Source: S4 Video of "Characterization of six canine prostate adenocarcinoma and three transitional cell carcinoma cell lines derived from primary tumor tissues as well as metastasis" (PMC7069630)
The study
The authors profile nine dog tumour cell lines from prostate and urinary bladder cancers, comparing them with the original tissues where available, for marker proteins, growth, shape and response to drugs (doxorubicin, carboplatin, meloxicam).

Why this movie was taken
It is one of nine movies, one per cell line, made to follow cell shape and growth over time. This one shows Adcarc1511.1, a line from the primary prostate adenocarcinoma of patient no. 4; two other lines came from lymph node metastases of the same dog. No drug treatment is described for these movies. Cells were seeded at 7,500 per well in a 96-well plate and kept under heated, humidified, CO2-regulated conditions. Single panel, greyscale transmitted light, no fluorescent marker, 100x magnification, same position imaged every 15 min. The survey is stated as 72 h; the printed clock (days:hours:minutes:seconds) runs from 0 to 2:21:15:01, about 69.25 h. Scale bar 100 µm.

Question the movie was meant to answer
How do the cells of this line look, attach, arrange themselves and grow over about three days in culture?

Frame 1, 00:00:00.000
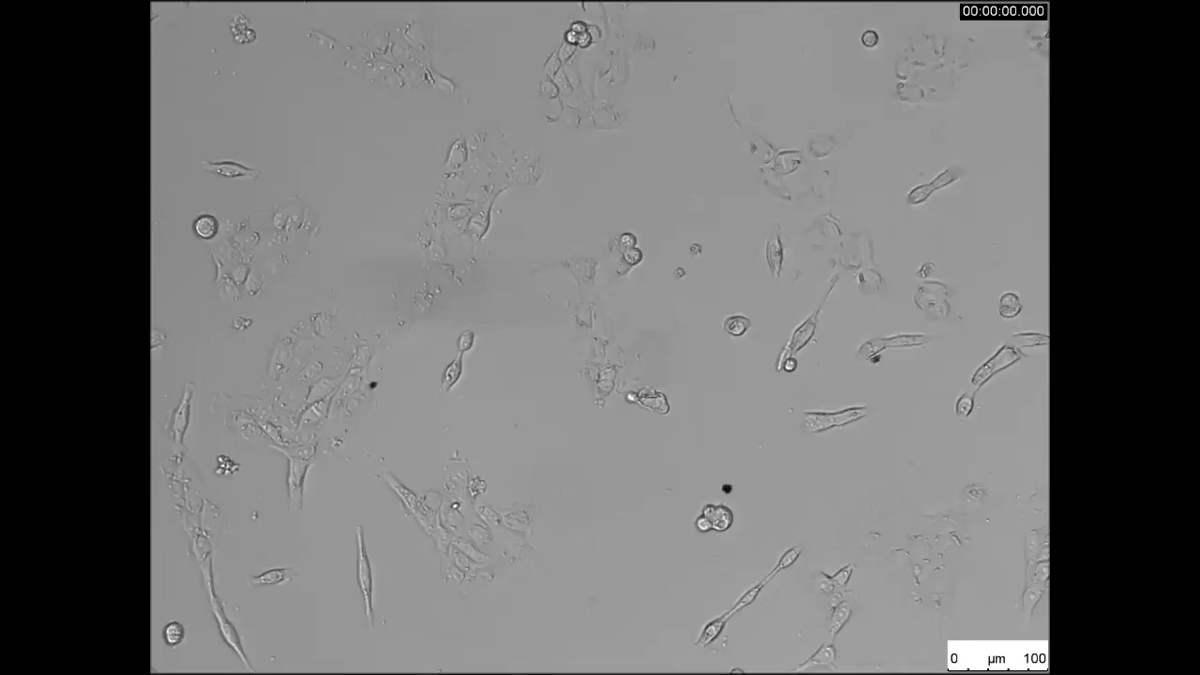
These are epithelial-derived tumour cells from a dog's primary prostate adenocarcinoma, now living on plastic without the gland's basement membrane or stroma. Adherent cells of this kind generally grip the protein-coated surface through integrins, spread by pushing out actin-driven protrusions, hold neighbours through cell-cell junctions, and round up to divide. With no drug described, three days of filming tests what the line does by itself: whether it scatters or forms islands, how much it moves, and whether division outpaces death.

The population has already attached and is sparse, with most of the surface unoccupied, so the clock starts some time after seeding. Two growth forms coexist. Some cells are spindle-shaped and bipolar, alone or joined end to end in short chains by thin processes, which may be recent daughters or cells that met. Others lie in loose islands, spread so thin that their edges barely refract light and mainly nuclei and granules show. Whether these are distinct subpopulations or interchangeable states cannot be told yet. The refractile round cells could be loosely attached, preparing to divide or dying; a few lobed, grape-like clusters look more like blebbing, probably apoptotic cells. Later frames should separate these possibilities.

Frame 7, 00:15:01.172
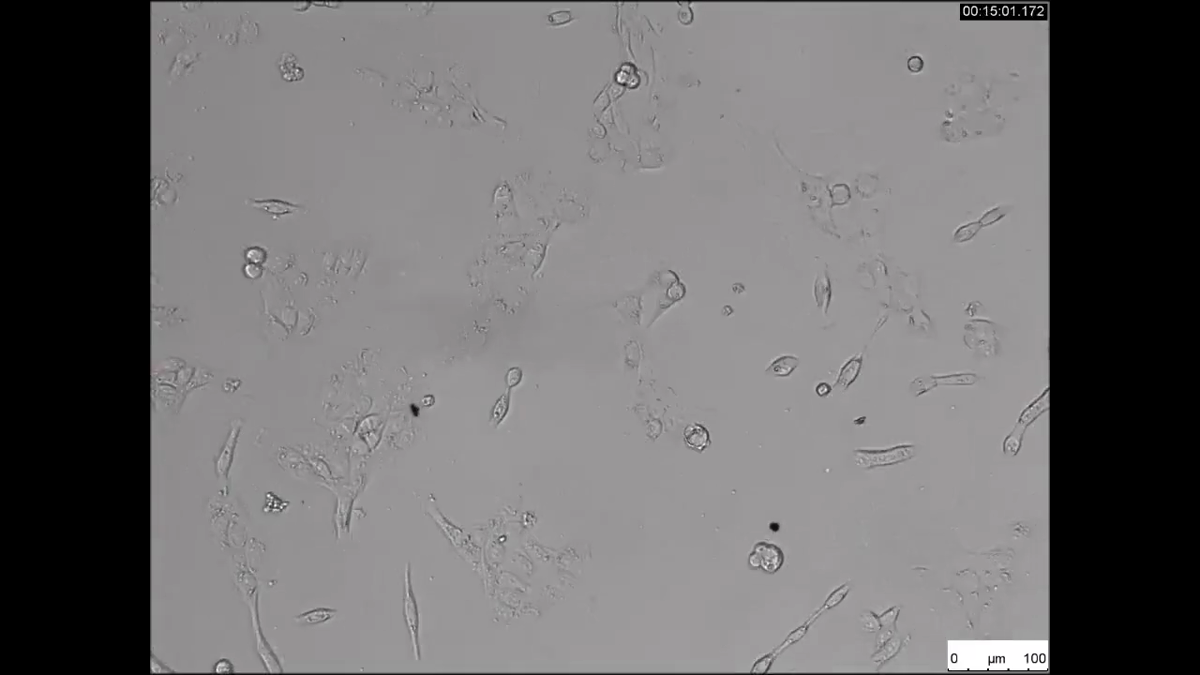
The tumour cells are already cycling. The smooth, rounded cell beside an island has become two touching, similar-sized rounded cells, each narrower than the parent, as expected when one cell's volume is shared. Within 15 minutes it probably passed from late mitosis through furrowing, driven in animal cells by a contractile actomyosin ring. That makes at least some of the round cells mitotic rather than poorly attached.

Another rounded pair, probably recent daughters, is rebuilding adhesions: a thin lamella and tapering process now extend beside one still-round body. A nearby solitary round cell has become more oval. Conversely, an irregular elongated cell with a small bud has pulled in to a rough-edged sphere; it could be entering mitosis or retracting before death.

Most spindle cells, chains and islands kept their form and spacing, as did the lobed clusters. The whole field shifted together, so that displacement is not migration.

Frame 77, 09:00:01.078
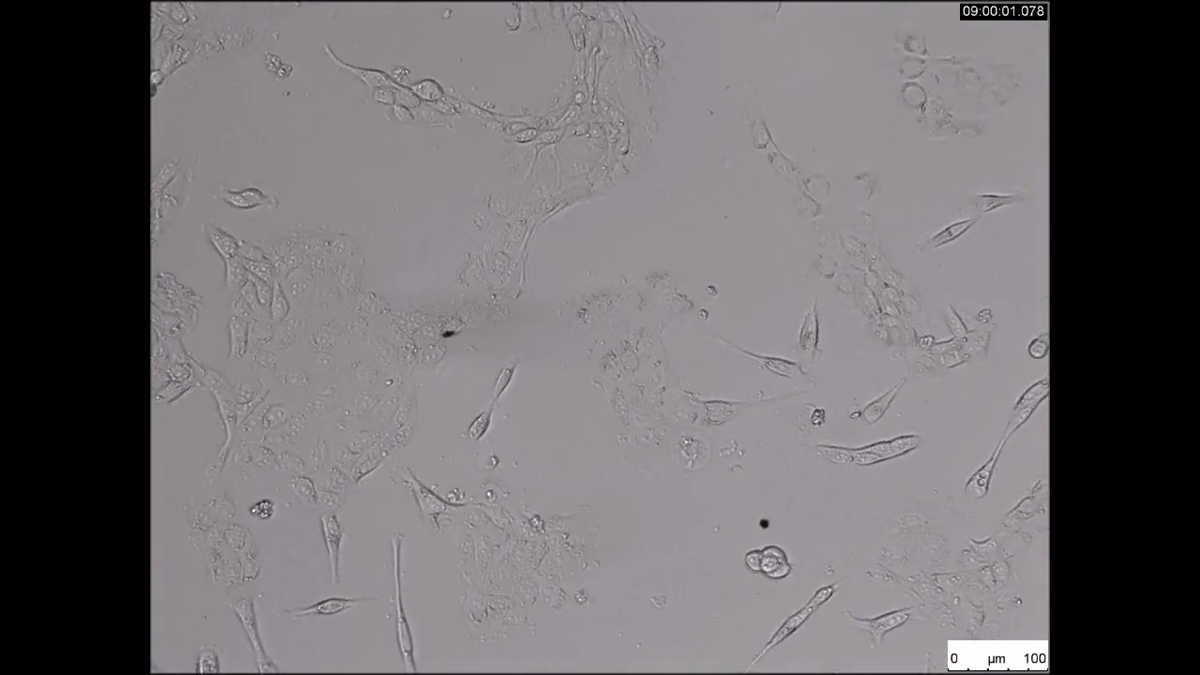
The scattered islands are now merging into epithelial sheets, so this line's island-forming cells behave cohesively. On the left, neighbouring groups reached across the gaps, and their margin drew into a smooth, concave band of elongated cells by about 4.5 to 6 h, as a contractile edge under tension would. By 9 h those cells had flattened into a broad continuous sheet. Cadherin junctions and actin-driven spreading probably drive this, though neither is visible.

The culture is also dividing briskly. About a dozen rounded cells, at island margins and on bare plastic, became touching, equal pairs that flattened again within an hour or two. Division therefore adds cells while spreading adds much of the area.

The spindle cells mostly stay outside the sheets and move little, but they cycle too. One lone spindle rounded by 7.25 h, split by 7.75 h and became two joined spindles soon after 9 h. One end of a rod-shaped body rounded and split near 2 h and became a short row of cells, so division is one source of the chains. Two other joined pairs drew apart near 5 h but rejoined within about 1.5 h, so those links are dynamic.

The small lobed cluster never re-spread, consistent with death. A granular round body swelled into a thin-walled balloon and paled, probably losing membrane integrity.

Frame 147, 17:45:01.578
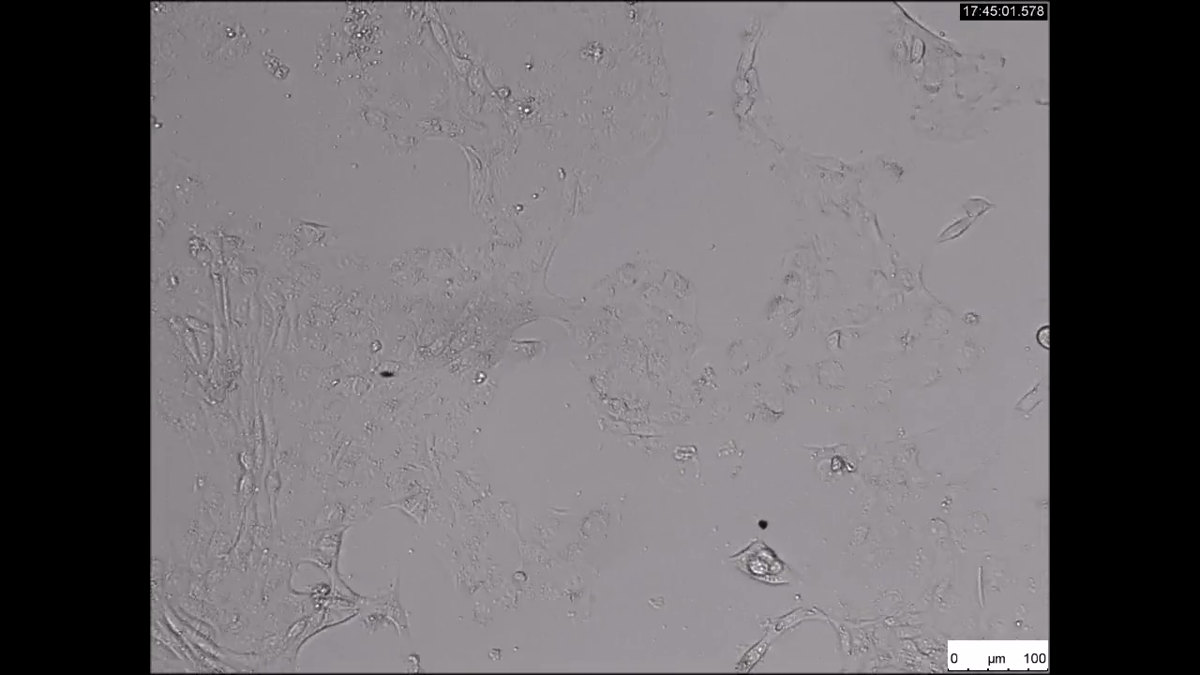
The separate islands have now joined into a thin, nearly continuous network across much of the field, and most lone spindle cells are gone, so the earlier remark that they stay outside the sheets needs correcting. At lower left two spindle cells touched near 13 h and later formed part of a strand bridging sheet margins. This favours interchangeable states, though individual conversions are hard to follow. Smooth concave edges still border the gaps, fitting tension carried between anchored cells.

Division continues beside this rearrangement: a lone spindle cell at the right rounded by 16.75 h, was two equal spheres at 17.25 h, and its daughters had already elongated into a spindle pair by 17.75 h. Mitosis thus rounds these cells only briefly.

The sheet is also mobile. A dark particle apparently riding on it drifted one way until about 13 h, then reversed, covering over 100 µm back by 17.75 h, while another on bare plastic stayed put. At the left, elongated cells have aligned into long parallel bundles, probably through crowding and shared tension.

The compact rounded group by the fixed particle spread from about 10 h, contracted near 14 h and again near 16 to 17 h, then spread each time, so it is alive. The left lobed cluster never spread, and new refractile granular clumps on the upper sheet probably mark some cell death.

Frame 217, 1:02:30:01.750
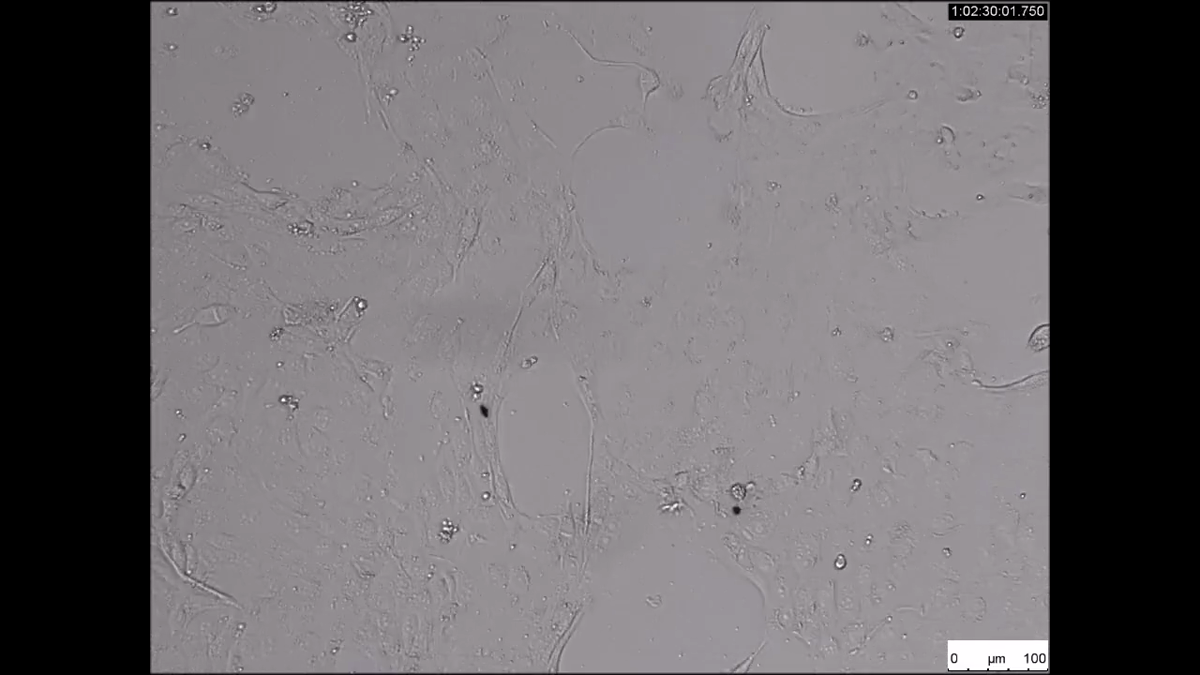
The sheet is closing the gaps in its network by flattening, moving and dividing. The tight arch of strands at lower left shrank from about 19 h and was filled by about 23.5 h. The parallel bundles beside it gave way to broad, thin cells, so that alignment was transient. The central bare area has been bridged into separate gaps, the upper one a narrow oval flanked by elongated cells, probably under tension.

Movement is collective: the particle riding on the sheet travelled about 100 µm toward the central gap, with refractile debris alongside it, before veering after about 25 h. The "fixed" particle also began to shift after about 20.5 h, as neighbouring cells spread around it, so it was stationary only while no cells were pulling on it. The compact rounded group beside it flattened by 22 h.

Cells inside the sheet are cycling. Beside the riding particle, a rounding cell showed a bright transverse band like a metaphase plate at 24.5 h, was two bodies by 24.75 h, and its daughters had flattened into the gap's edge by about 26 h. A less rounded cell at lower left showed a similar band at 20.5 h, so some mitoses barely lift from the plastic and are easily missed. Scattered granular clumps suggest continuing low-level death.

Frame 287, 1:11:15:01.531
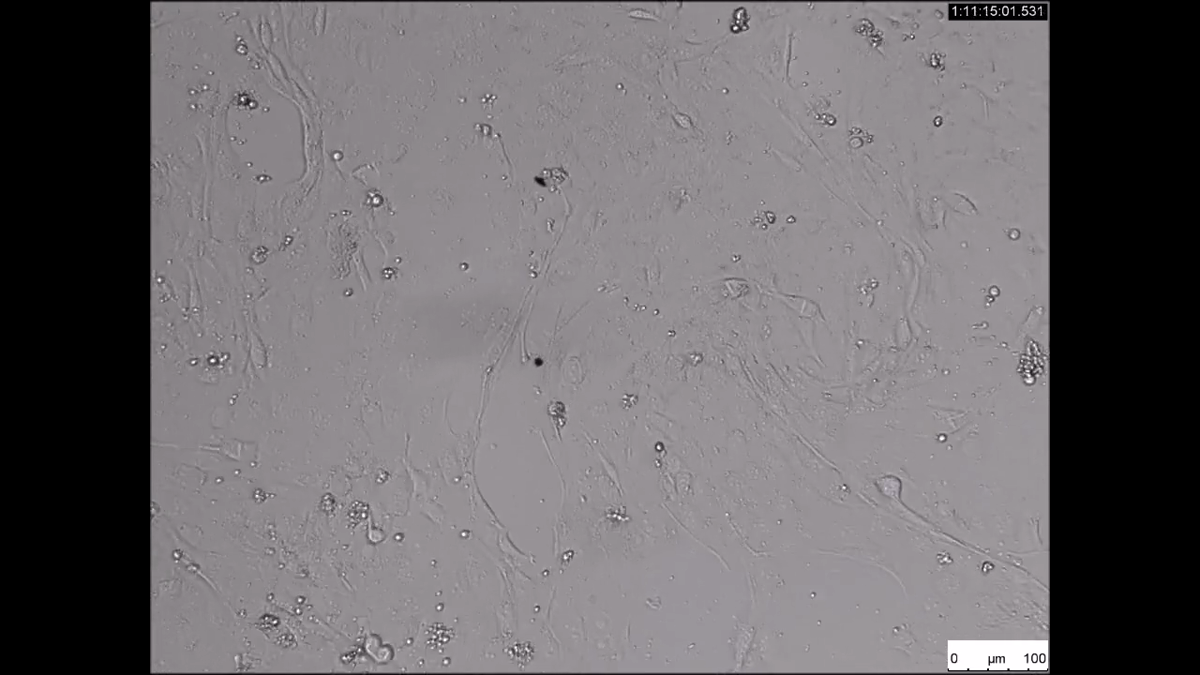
The tumour cells have nearly completed a thin sheet, but that sheet keeps flowing. Its upper central gap closed by about 32 h and the large one beyond it by 35 h; the upper-left gap narrowed to an oval, the central gap changed shape without clearly sealing, and a gap near the lower edge stays open. Junctional pulling and lamellar spreading probably drive this.

The flow is accelerating, from a median near 10 µm/h around 24 h to about 20 µm/h by 32 to 36 h. The two dark particles report different currents. Each travelled about 250 µm, one mostly upward and the other diagonally toward the centre at about 30 µm/h, while a speck in the lower gap held its place, ruling out a stage shift. The second particle also drew away from the granular body beside it, so neighbouring parts moved at different rates.

Long strands of elongated cells formed along the central gap and at lower right, suggesting renewed tension.

Division and death run together. Cells within the sheet showed metaphase-like plates at 27.5 and 30 h and flattened within about half an hour, so the fuller coverage includes some new cells. Refractile granular clumps have become more numerous, with a large grape-like cluster at the right margin, so death has probably increased. Smooth, swollen bodies among the lower-left clumps could be blebbing or rounded cells.

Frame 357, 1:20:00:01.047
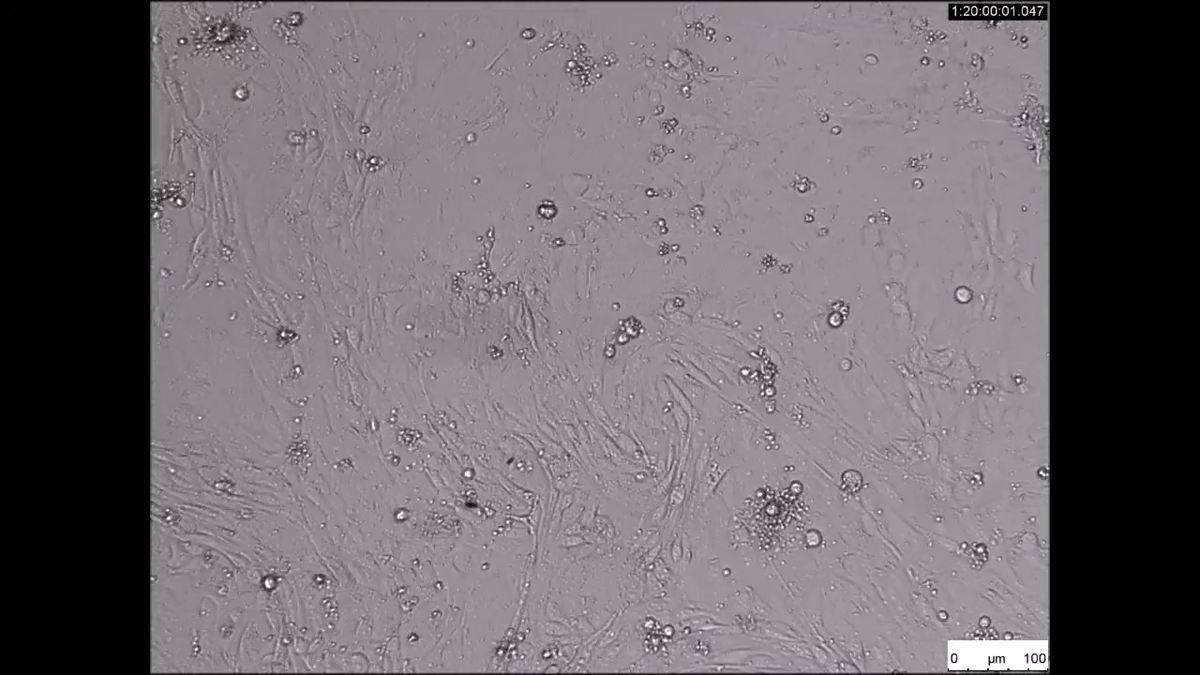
The sheet now covers nearly all the visible surface, and confluence has not stopped its flow, which is near its fastest at 25 to 30 µm/h. The central gap narrowed and could no longer be made out by about 39.5 h. The two riding particles, once in separate currents, then moved the same way: both reversed, the elongated one overtook the round one, and it travelled toward the lower edge at about 50 µm/h.

Mitosis continues in the flat cells. At lower right one cell rounded by 35.5 h and was an equal pair at 36.5 h; another showed a metaphase-like plate at 39.25 h and was two spheres at 39.5 h. At left a plate at 41.5 h gave two daughters by 42.25 h. All three pairs flattened back into the sheet.

Spindle-shaped cells have packed into side-by-side bundles at left and a curved whorl near the centre, clearest after about 42.5 h. Flow, crowding and rising cell number could all contribute.

Death is rising too. A lobed, blebbing body appeared at 39.75 h where the sheet had been flat, condensed by 41 h, then scattered fine particles, as in apoptotic fragmentation. A granular round body apparently swelled into a thin-walled balloon, consistent with failing membranes, and other smooth, pale spheres have stayed round for hours, unlike the brief mitotic rounding here.

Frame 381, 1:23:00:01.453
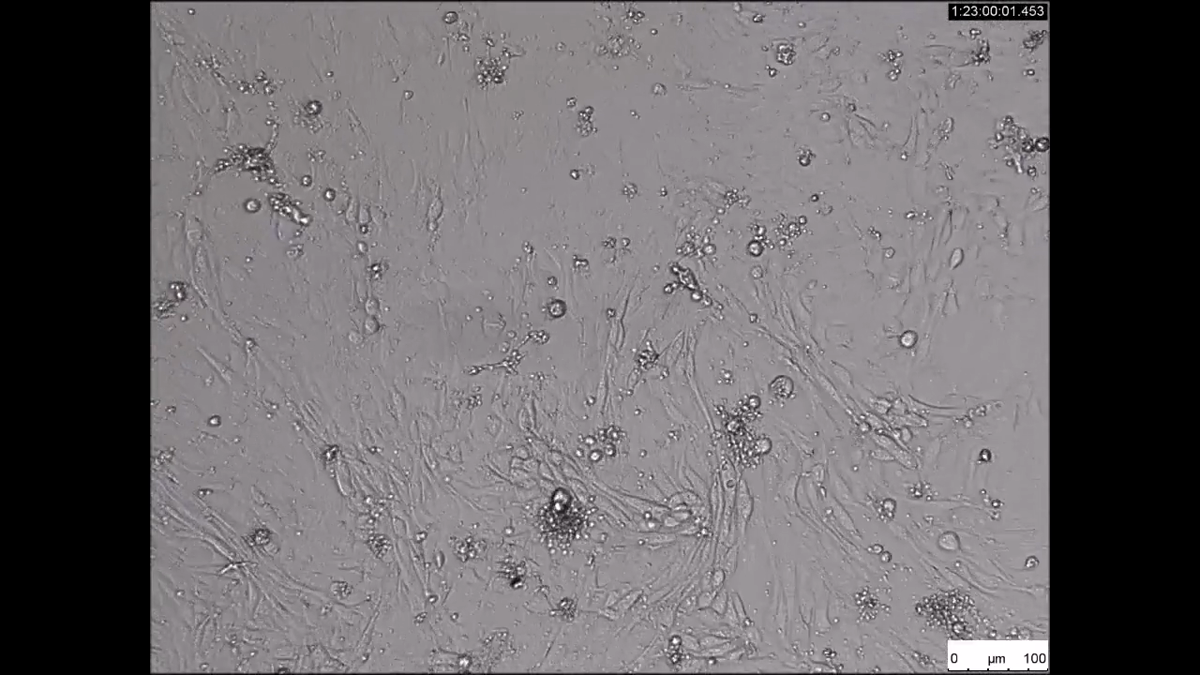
The sheet is now rotating as a vortex around the central whorl. Debris riding on it moved down one side and up the other, while a clump at the top crossed from the rising to the descending side, all by roughly 90-150 µm in 3 h. These opposite directions rule out a stage shift. The whorl itself condensed into thick cords that meet in a V, and another cord formed beside it. Their cells look narrower and more sharply outlined, so they have probably shortened sideways and gained height as actomyosin tension and shear pulled them together. Whether the thin sheet between the cords has torn is unclear.

Cells still divide under this tension: in a cord of the V, one showed a metaphase-like plate at 46 h and was two adjacent rounded cells by 46.5 h.

Death continues quickly. A granular body on a long strand, visible by 45 h, met the small dark particle near 46 h and became a large dark refractile ball by 46.25 h, then was surrounded by vesicles by 47 h, as in apoptotic fragmentation. The strand below it turned into beads by 46.25 h and was gone by 46.5 h, so a long cell process probably broke up too. At upper left, a round body swelled, budded and collapsed into an irregular clump. Two pale balloons stayed round, further evidence against mitosis.

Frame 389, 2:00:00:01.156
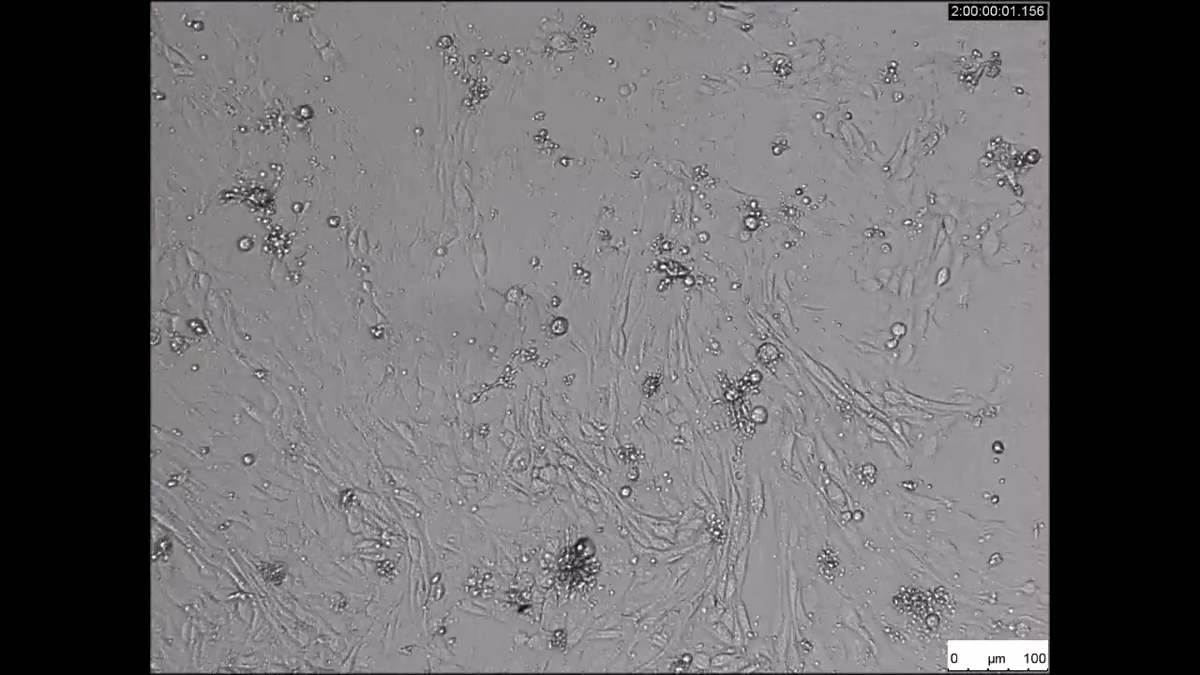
The sheet keeps turning in the same sense, carried by its own cells. Dead clumps on the flank by the large dark cluster descended about 25-45 µm in this hour, while debris across the whorl rose about 30 µm and a clump above it slid from the rising toward the descending side. The pace is similar to, or slightly below, the previous 3 h. The far upper right barely follows, so the rotation is local and neighbouring regions must shear.

The cords are being remodelled. The sharply outlined cells where the V meets lost their contrast by 48 h and the cord fanned into finer parallel strands, so that condensation was partly transient, probably as cells re-spread or slid past each other. The diagonal cord opposite instead became straighter and narrower, suggesting tension along it.

Death continues in the moving sheet: beads at the V's tip became a vesicle rosette, an elongated clump at upper left broke into another, and a granular body shrank into a small dark clump. No division is clear.

